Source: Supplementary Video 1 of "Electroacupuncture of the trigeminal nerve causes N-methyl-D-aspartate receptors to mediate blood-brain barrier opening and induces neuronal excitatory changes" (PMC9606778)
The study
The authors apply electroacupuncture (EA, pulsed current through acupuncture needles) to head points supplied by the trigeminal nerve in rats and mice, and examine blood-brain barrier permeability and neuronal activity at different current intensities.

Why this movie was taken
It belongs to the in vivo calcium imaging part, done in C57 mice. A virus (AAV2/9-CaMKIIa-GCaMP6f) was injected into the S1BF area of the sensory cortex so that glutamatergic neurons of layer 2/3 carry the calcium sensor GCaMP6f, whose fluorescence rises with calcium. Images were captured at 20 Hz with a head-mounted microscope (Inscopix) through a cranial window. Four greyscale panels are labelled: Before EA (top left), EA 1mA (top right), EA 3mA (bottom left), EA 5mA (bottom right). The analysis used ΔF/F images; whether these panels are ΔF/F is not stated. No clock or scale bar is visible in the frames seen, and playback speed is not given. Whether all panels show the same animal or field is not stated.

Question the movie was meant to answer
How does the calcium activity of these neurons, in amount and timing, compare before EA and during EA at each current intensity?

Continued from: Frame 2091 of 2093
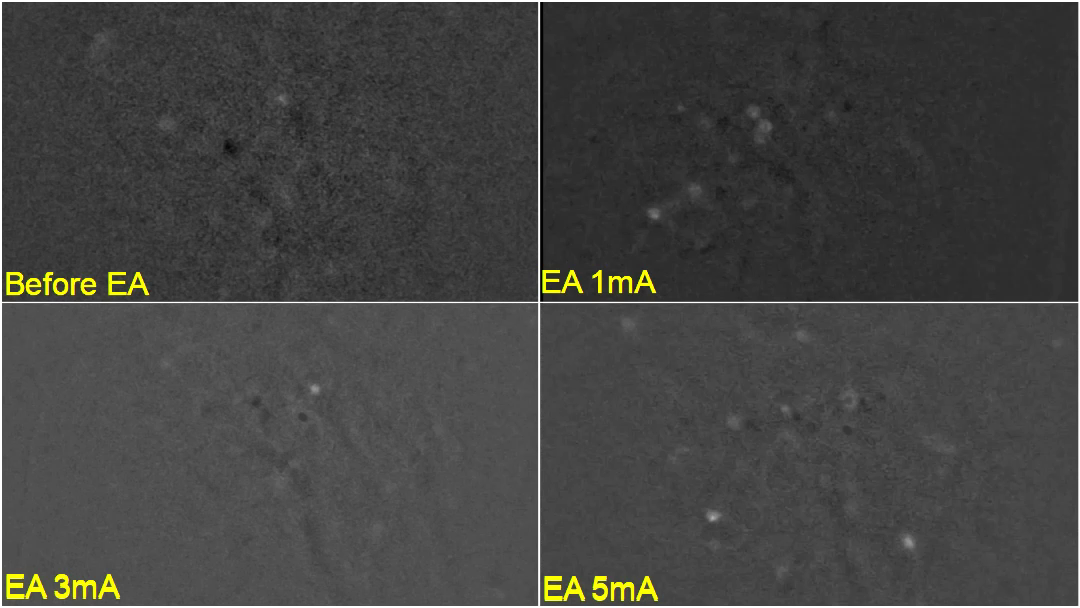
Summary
Layer 2/3 excitatory neurons of the barrel field receive trigeminal input through the thalamus and are held to sparse firing by local inhibition. GCaMP6f brightens as firing admits calcium and fades as cells extrude it.

Before EA, one neuron gave a single long burst (about frames 380-560) with a fainter companion, and otherwise small irregular transients. That clip of about 632 frames is shown three times, restarting near 635 and 1267, then held from 1897. During EA, groups of neurons flared on a steady 36-frame cycle, often with two beats per cycle. At 5 mA the beat runs from the first frames to the last, strongest at 761. At 3 mA it runs until the clip is held near 1841. At 1 mA it emerges after about 440, drives a group of about ten cells by 1061, and returns from 1337 to 1629 in a second recording of the same field, which begins at 1165 and is held from about 1669. Some cells dim when the groups flare, and others drift slowly brighter without flashing. Tissue movement at 3 mA follows the same cycle.

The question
Timing changes clearly: calcium activity is irregular before EA and periodic at all three currents. At 5 mA one outlying cell flashes at 757 and at 36-frame steps through to 2053, too regular for spontaneous firing and probably set by the stimulator's program. Related rat work used 2/100 Hz current switched on and off every 6 s (PMC12552013), but the pattern and time scale here are unknown. Amount probably rises too: among clearly fluctuating spots, none of 3 before EA, 5 of 17 at 1 mA (530-1157) and 16 of 30 at 5 mA (1000-1629) follow the beat. These counts are approximate, because the pre-EA panel is noisier and movement can add false spots, especially at 3 mA. Activity does not visibly rise step by step with current. Single frames mislead: 5 mA looks quiet at 1161 only because it falls between beats. Unequal clip lengths, display scales and missing pulse markers prevent ranking; per-cell traces on a common scale with stimulus times are needed.

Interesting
The 3 and 5 mA panels show the same field, slightly shifted: at least eight cells correspond. The same outlying neuron flashes every 36 frames in both, and the same soma darkens as its neighbours flare. I am confident of the match. The darkening could be feedback inhibition, as excitatory cells readily recruit local interneurons in this cortex (PMC5906477), or a focus shift; imaging at several depths or labelling interneurons would separate them.

The soma that becomes ring-shaped at 5 mA starts dark and brightens slowly in both recordings, and a distant 5 mA cell does so mainly after 1200. This could mean raised resting calcium, increased excitability or baseline drift. I am confident of the change, not its cause; post-EA recording with electrophysiology would test it.

Some cells lose one of two beats per cycle: the outlying 5 mA cell after about 541, the 3 mA group after about 1500. This may be adaptation to repeated trains. It is a guess; varying the train interval would test it.

